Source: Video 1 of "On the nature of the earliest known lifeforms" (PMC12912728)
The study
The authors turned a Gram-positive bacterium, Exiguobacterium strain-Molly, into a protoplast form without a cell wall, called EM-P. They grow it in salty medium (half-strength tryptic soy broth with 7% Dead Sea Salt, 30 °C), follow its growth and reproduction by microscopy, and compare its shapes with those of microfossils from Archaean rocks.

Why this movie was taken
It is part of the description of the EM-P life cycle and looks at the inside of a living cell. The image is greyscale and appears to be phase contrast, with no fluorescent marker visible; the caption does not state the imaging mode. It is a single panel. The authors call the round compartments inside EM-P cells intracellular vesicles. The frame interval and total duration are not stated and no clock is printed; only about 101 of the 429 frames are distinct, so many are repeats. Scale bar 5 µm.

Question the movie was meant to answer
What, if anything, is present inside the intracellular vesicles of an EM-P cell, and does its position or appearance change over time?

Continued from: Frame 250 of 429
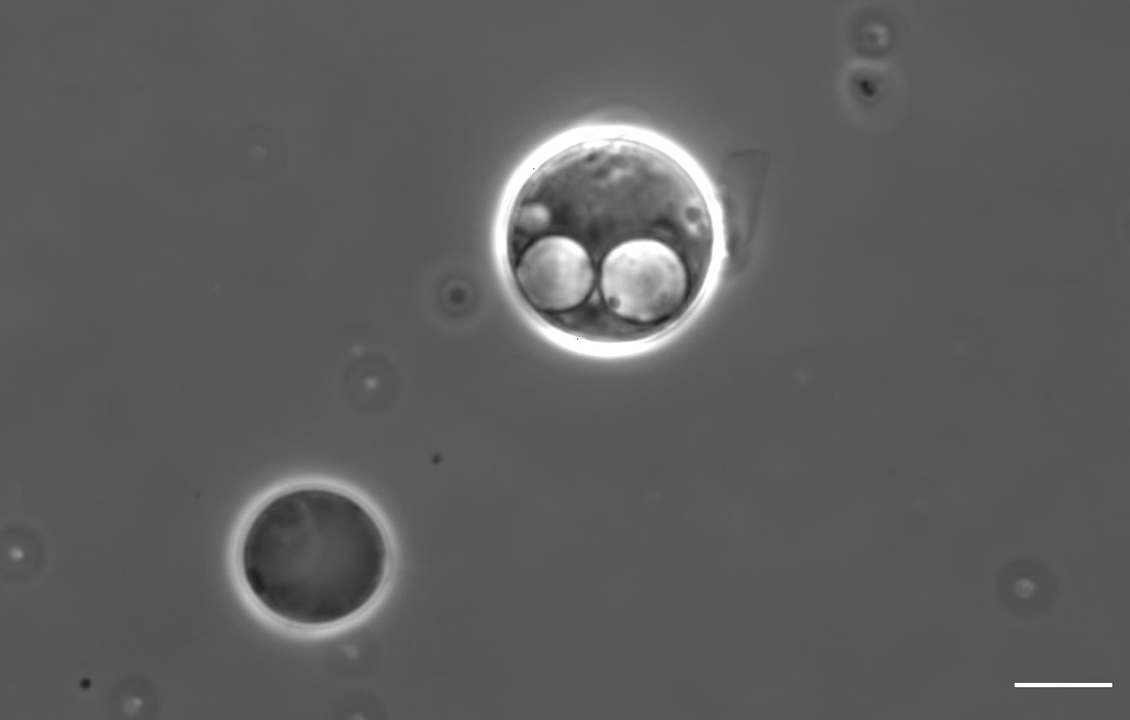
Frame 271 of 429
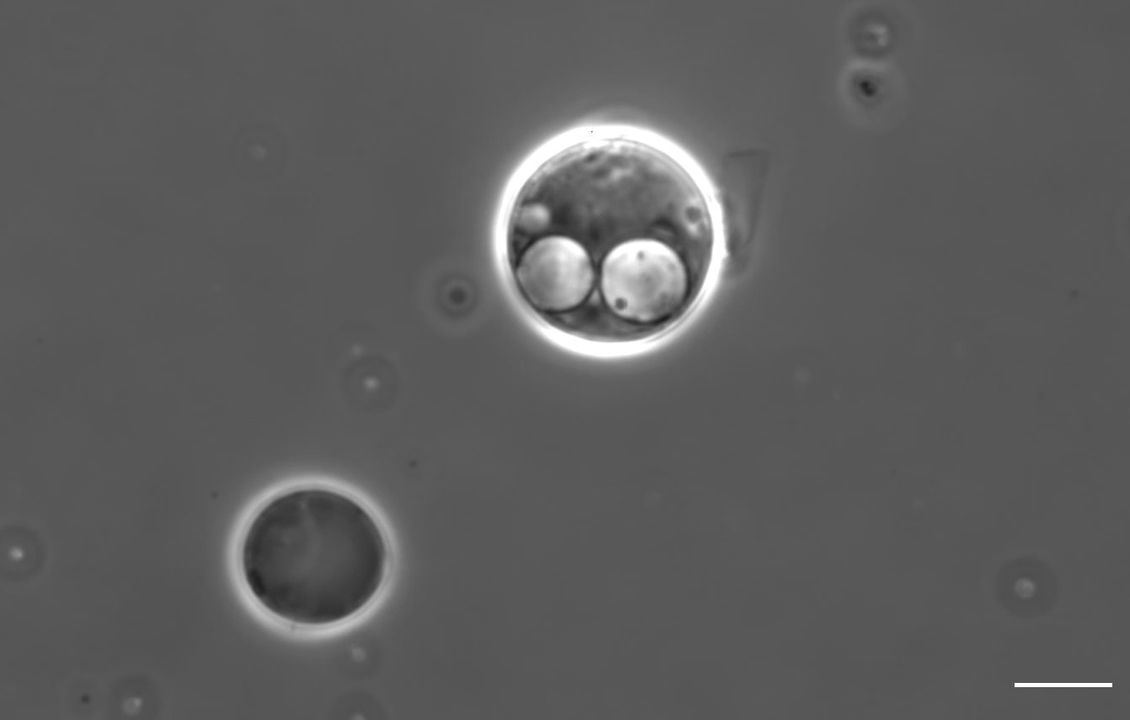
The larger body leaves the vesicle membrane a second time, which weakens the case for firm adhesion that its long stay had slightly strengthened. It lingers at the lower side wall for most of the interval, then late on moves about 0.4 µm into the lumen, where it appears as a round, dark body with a clear gap to the membrane. Repeated approach and departure suit a freely diffusing particle slowed near the wall; weak, reversible binding or a slack tether also remains possible.

The smaller body sharpens again near the top of the vesicle, about 0.6 µm from its last faint position, so its earlier fading was most likely movement in depth. The two are now about 2.8 µm apart. Two free particles in the medium fade meanwhile, while the cells and stationary particles stay sharp, so a focus change is unlikely to explain both bodies sharpening. The vesicles themselves show no fusion, budding or release.

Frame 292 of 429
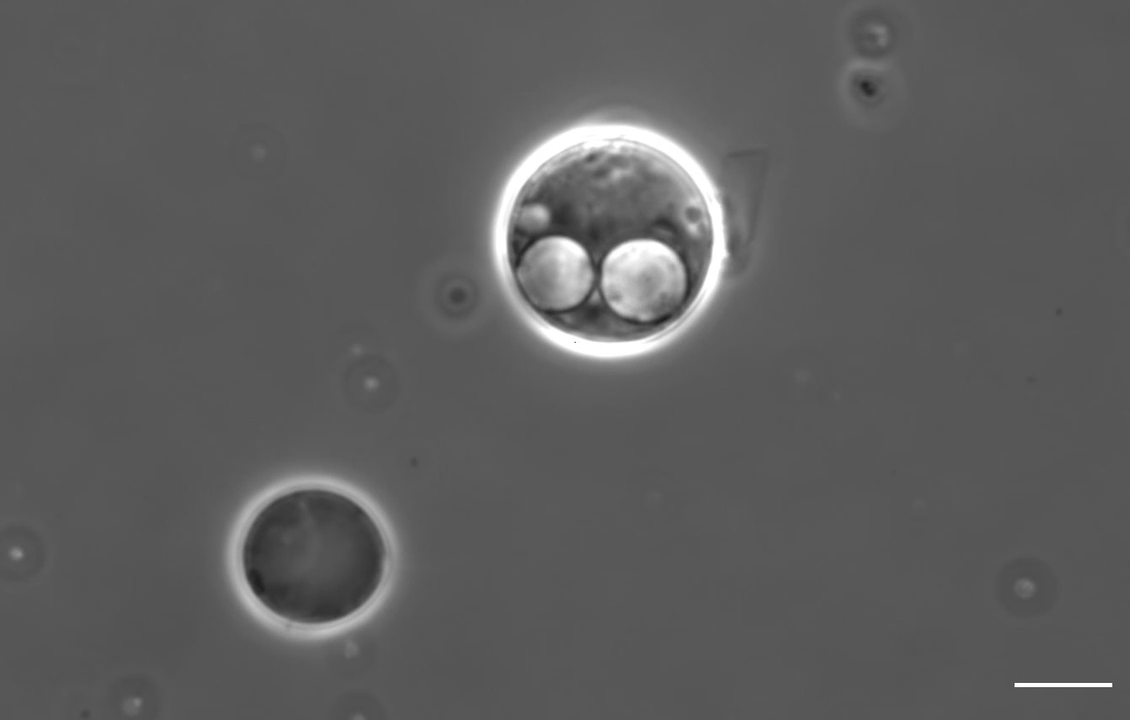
Both main bodies inside the vesicle now seem to leave the focal plane, using the depth of a roughly spherical lumen about 4 µm across. The smaller body goes first, fading early from a dark spot until it can hardly be detected. What remains near the top of the vesicle is a faint speck close under the membrane, which could be this body or the fainter third one, since a second speck lies beside the smaller body just before it fades. The larger one fades more gradually into a soft smudge, moving about 0.4–0.5 µm up along the side nearest the partner vesicle. The vesicle membranes, both cell outlines and stationary particles stay equally sharp, so separate movements in depth explain this better than focus drift. Dissolution is unlikely for the larger body, which faded and recovered before.

The vesicle wall curves inward above and below its midline, so the larger body could be sliding along the membrane while appearing inside the outline. This movement therefore cannot distinguish free diffusion from weak membrane contact or a slack tether. The vesicles neither fuse nor shrink, and no body is seen crossing a membrane.

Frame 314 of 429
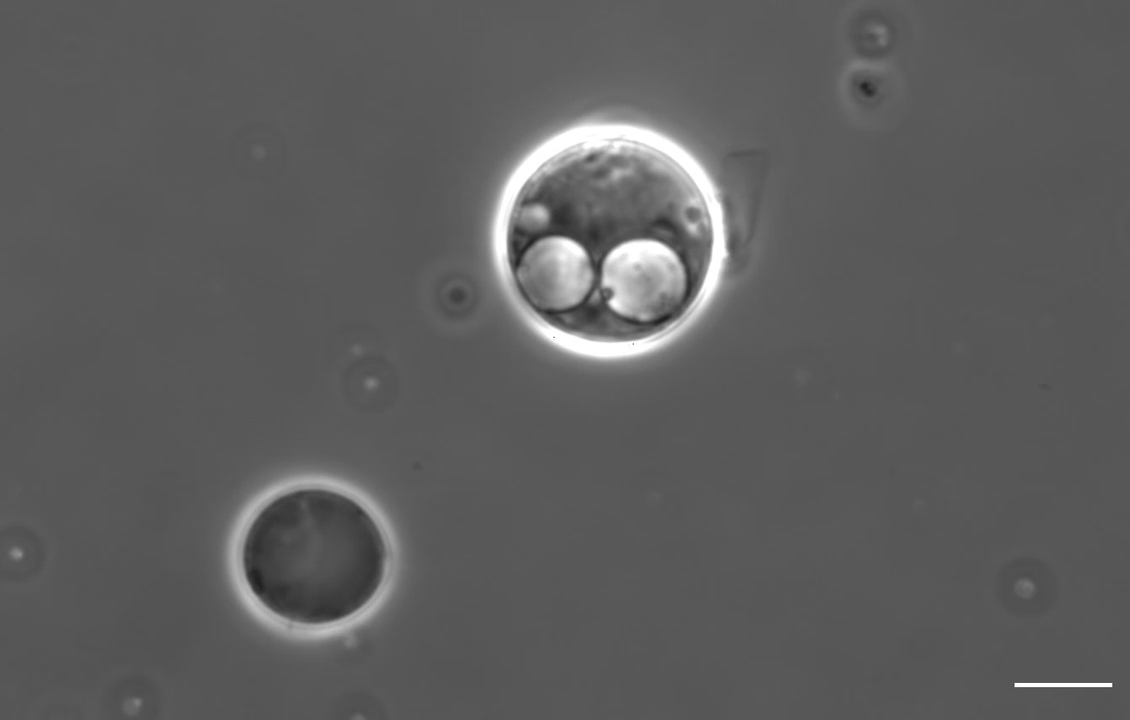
The larger body swings back into focus and returns to the vesicle membrane, its third visible approach to the same side of the lumen. It darkens first while still clear of the wall, then shifts about 0.5 µm toward the partner vesicle and stays there, overlapping the membrane line. Regaining its contrast and its width of roughly 0.7 µm again argues against dissolution. Repeated returns to this side make weak adhesion or a slack tether somewhat more plausible, although Brownian motion in a small lumen could also produce them.

At the wall the body shows a dark rim and paler centre. It could be a small membrane-bound vesicle rather than a solid aggregate, but slight defocus gives a similar ring. It interrupts the vesicle's bright edge, yet passage through the membrane is not shown. The smaller body probably reappears as a faint spot nearer the middle, about 2 µm away, so the two still move independently.

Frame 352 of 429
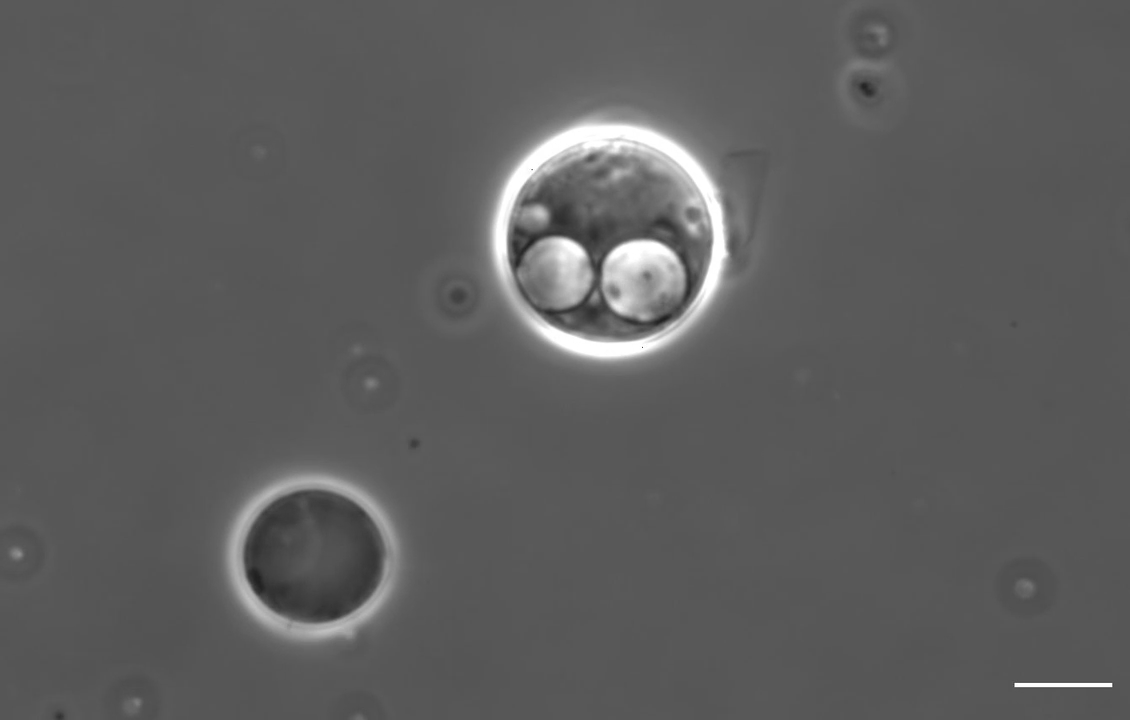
The larger body leaves the membrane again and returns to the lumen, so its overlap with the vesicle's edge was not passage into the cytoplasm. It stays at the wall for most of the interval, then late on moves about 0.4 µm inward, leaving a visible gap and an unbroken, smooth membrane behind it. This third clear departure makes firm attachment unlikely; brief, weak adhesion, slowed diffusion near the wall or a slack tether could each explain the long stays.

Away from the wall, the body is oblong and fairly evenly dark. The dark rim with a paler centre was therefore probably a focus or membrane-edge effect, which weakens my suggestion of a small vesicle, though its composition remains unknown.

The smaller body sharpens near the middle of the lumen, about 0.6 µm from its earlier faint position, while a free particle outside also darkens gradually. Both changes fit thermal drift in depth. The vesicles show no fusion or release.

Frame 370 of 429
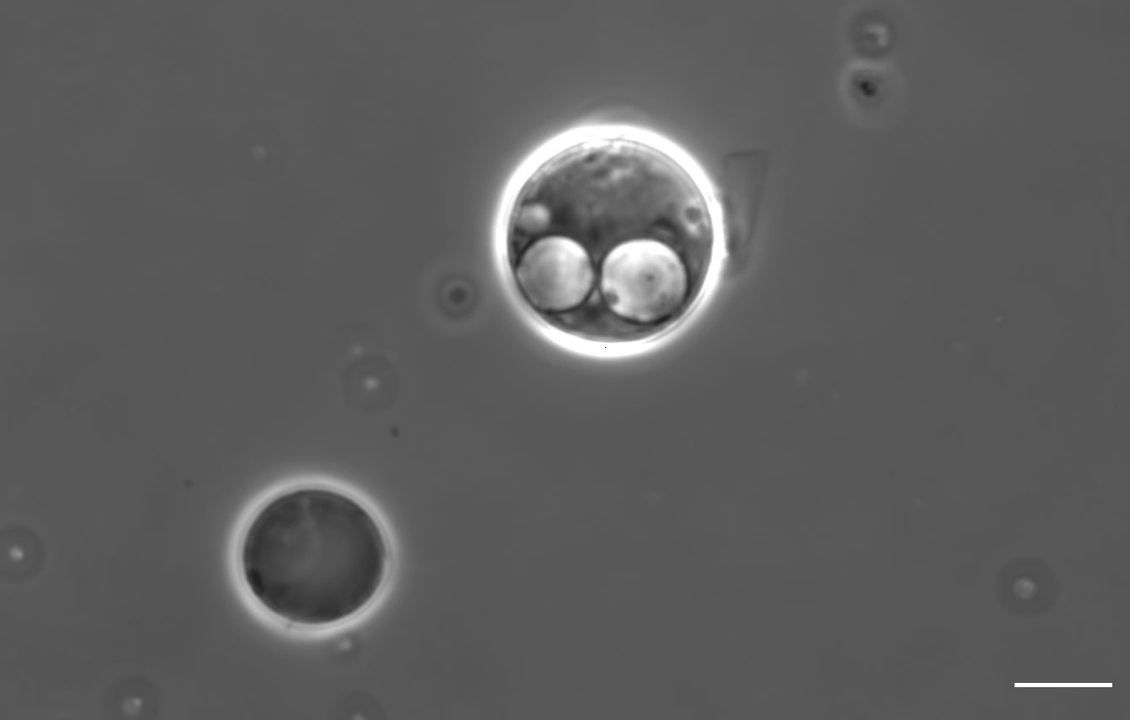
The larger body reaches the vesicle membrane again, its fourth visible approach on the side nearest the partner vesicle. It moves gradually, about 0.5 µm in all and mostly downward alongside the wall, narrowing its gap step by step until it overlaps the membrane edge at the end. This repeated approach and departure still fits weak adhesion, slowed diffusion near the wall or a slack tether. The smaller body shifts about 0.2–0.3 µm, mostly away from the wall, and softens slightly, probably by drifting in depth, leaving the pair about 2.3 µm apart.

Three free particles in the medium each drift up to roughly 1 µm in the same general direction, so slow flow may act outside. The particle beside the smaller cell takes a different course, however, so any flow is weak or uneven. The bodies in the vesicle share neither that direction nor each other's. That is consistent with both lying in enclosed fluid shielded from the medium, though it does not prove it. The vesicles show no fusion or release.

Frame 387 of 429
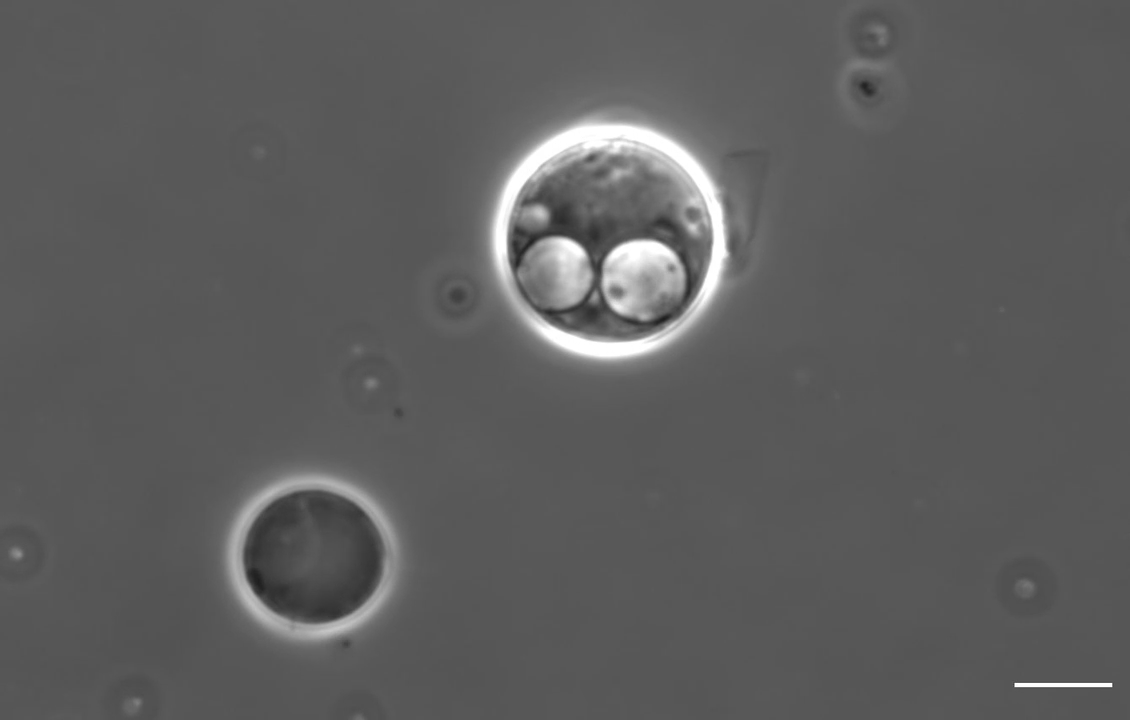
The larger body leaves the vesicle membrane for the fourth time, which makes lasting attachment still harder to defend. It lifts slightly off the wall early, drifts back toward it, then moves away again, ending about 0.4 µm inward as an oblong, dark body with a clear gap. This back-and-forth over short distances suits a Brownian particle slowed near a membrane. Brief, weak adhesion or a slack tether is still possible.

The smaller body crosses about 1.1 µm toward the opposite, upper side of the lumen. It passes over fixed darker mottling there, which makes it hard to see for a moment, but it can be followed from position to position and stands out again as a compact spot. The pair is now about 3 µm apart.

Outside, the particle between the cells moves about 1 µm, and another beside the smaller cell turns from bright to dark, again showing that thermal drift can change contrast. The vesicles keep their size and outline, with no fusion or release.

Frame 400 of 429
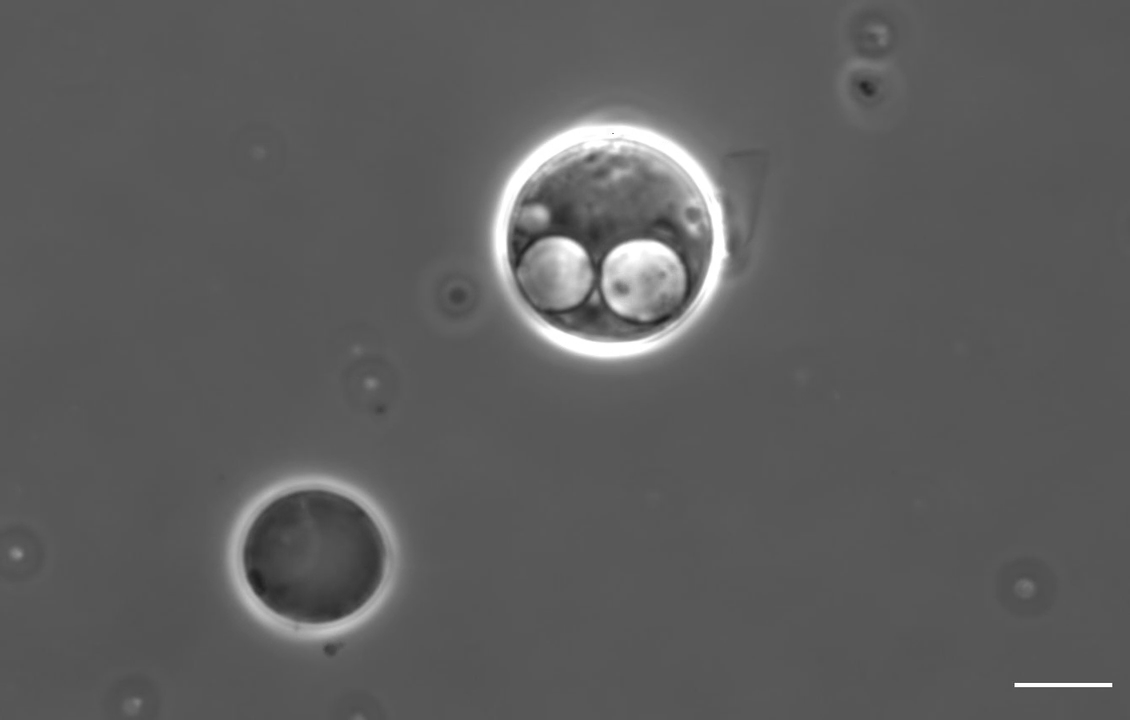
Both bodies are now in the open lumen and have come closer together, as two particles wandering independently sometimes will. The larger one hovers near the membrane for most of the interval, rounding up and turning oblong again. It then moves about 0.35 µm further inward, so its fourth departure continues rather than ending in a quick return. That suits slow diffusion near the wall followed by freer movement; a slack tether would now have to span a wider gap, but remains possible.

The smaller body leaves the upper far side and drifts about 0.6 µm toward the middle, softening as it probably moves in depth. The pair is now about 2.2 µm apart, down from 3 µm, without contact.

Outside, the particle between the cells and the one beside the smaller cell both drift nearly 1 µm the same way, again pointing to slow flow in the medium. The two bodies move in roughly opposite directions, which further supports enclosure in fluid shielded from that flow. The vesicles show no fusion or release.

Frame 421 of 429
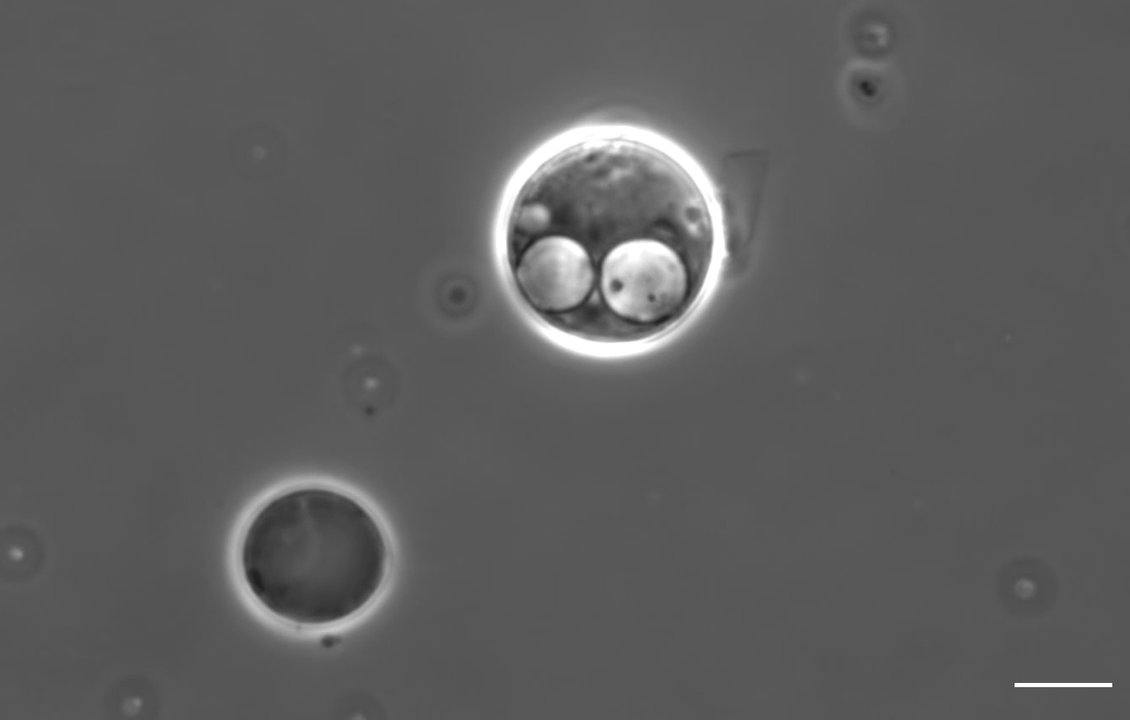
The smaller body again uses the width of the lumen, while the larger one moves slowly near the membrane, as expected of two unlinked particles diffusing in enclosed fluid. The smaller body travels about 1.3 µm from the upper middle toward the lower part of the vesicle, near the cell edge. Most of this comes late, as it sharpens from a faint ring into a compact dark spot, probably by drifting back into focus. The larger body drifts back only about 0.3 µm toward the side wall and becomes darker and rounder, with a gap still visible. Its inward movement has therefore reversed without clear contact, which again fits slow diffusion near the wall but leaves a slack tether possible.

Outside, the particle between the cells wanders and reverses, while the one beside the smaller cell follows a different path and seems to tumble. Any flow in the medium is therefore weak or intermittent, rather than steady. The vesicles show no fusion or release.

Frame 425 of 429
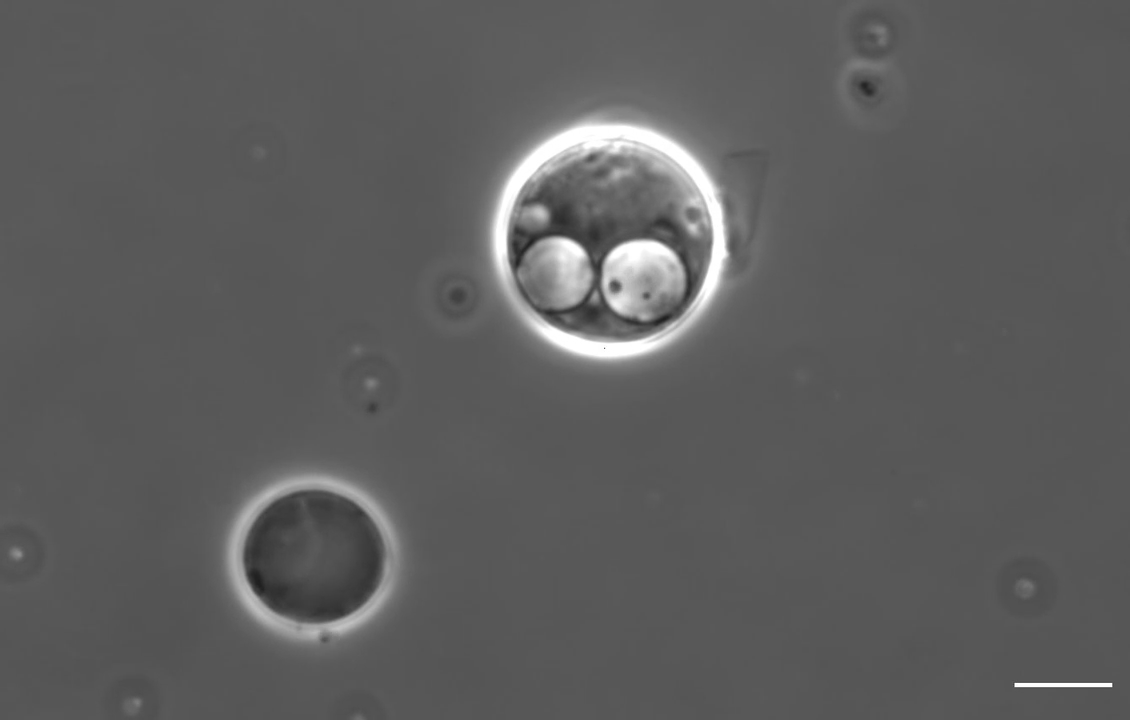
Both bodies make only small moves in this short interval, as expected of particles jostled by thermal motion in the vesicle fluid. The smaller one shifts about 0.3 µm back toward the middle of the lumen and stays a compact, dark spot, so it remains near the focal plane. The larger one moves only about 0.1 µm, too little to count as a new approach to the wall, and a gap to the membrane is still visible. The pair ends about 1.7 µm apart, slightly closer than before, without contact.

The smaller body's longer step fits faster diffusion of a smaller particle away from the membrane, but a single step cannot measure that difference. In the medium, two free particles each move about 0.2 µm, and the one beside the smaller cell changes from elongated to rounder, probably by tumbling. Passive motion of similar size therefore occurs outside the cells too. The vesicles keep their outlines, with no fusion or release.

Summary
EM-P lives without a wall, so its membrane and osmotic balance set its round shape. The larger cell, about 11 µm wide, encloses two vesicles of roughly 4 µm whose phase-bright contents are probably more dilute than the dark cytoplasm. One vesicle holds two main dark bodies, about 0.7 and 0.35 µm wide, and at least one fainter third, probably suspended in fluid and moved by thermal collisions.

No clock is given, so times are frame numbers. The smaller body fades and sharpens repeatedly as it probably drifts in depth; it can be followed almost throughout, except when it fades around frames 284–297. The larger stays on the side nearest the partner vesicle, fading from about frame 44 and recovering by 78–82. It reaches or overlaps the membrane around frames 125–130, 190–262, 305–348 and 370, and leaves each time. The third body is clearest between frames 31 and 44, 61 and 78, and 215 and 228, when all three are in view together; whether it is the same particle each time is unknown. At frame 425 the two main bodies are sharp, about 1.7 µm apart. The cell outlines and vesicles barely change, with no fusion, budding or release.

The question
The movie answers this largely. One vesicle contains at least three dark bodies, and their position and appearance change: compare frames 1, 35, 61, 82, 250, 370 and 425. They shift separately, fade, sharpen and turn, while the vesicle membranes stay still and sharp. Between successive distinct images the smaller body moves about 0.29 µm and the larger about 0.14 µm. Their steps are unrelated, and their mean squared displacement at first grows in proportion to elapsed images, as in Brownian motion. This strongly suggests free particles in a fluid lumen. The partner vesicle shows no moving body at any time.

The movie does not show what the bodies are, how they entered, or whether they are alive. In earlier work on EM-P, daughter cells bud from the vesicle membrane, detach into the lumen and become highly mobile [PMC10963365]. That makes small daughter cells the favoured reading, but aggregates remain possible. A slack tether on the larger body is also not excluded.

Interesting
1. The larger body lingers on one side of its vesicle, within an area about 1.1 µm across, while the smaller ranges over about 2.8 µm. The smaller spreads about four times faster, although its width alone would predict only about twice. Weak adhesion, wall drag or a slack tether could account for the rest. Confidence is high in the pattern, low in the cause. Timed three-dimensional tracking could compare its dwell times with simulated confined diffusion; a membrane dye could reveal a tether.

2. The bodies move while the large vesicles and small peripheral ones stay in place, and the cytoplasm shows no comparable motion. The cytoplasm may be crowded or stiff, or the vesicles may simply be wedged or membrane-anchored. Confidence is high that their mobility differs, low about why. Tracer particles in cytoplasm and lumen would compare viscosity, and a membrane dye could show attachments.

3. Only one of two touching vesicles visibly holds bodies, so the two probably have separate lumens and perhaps different histories. Confidence is fairly high, because bodies drifting in depth should have come into focus at some time, though ones fixed out of focus could be missed. Three-dimensional imaging with DNA and membrane dyes could test for cell-like contents; filming vesicle formation with a dye in the medium would show whether the lumen traps outside fluid.

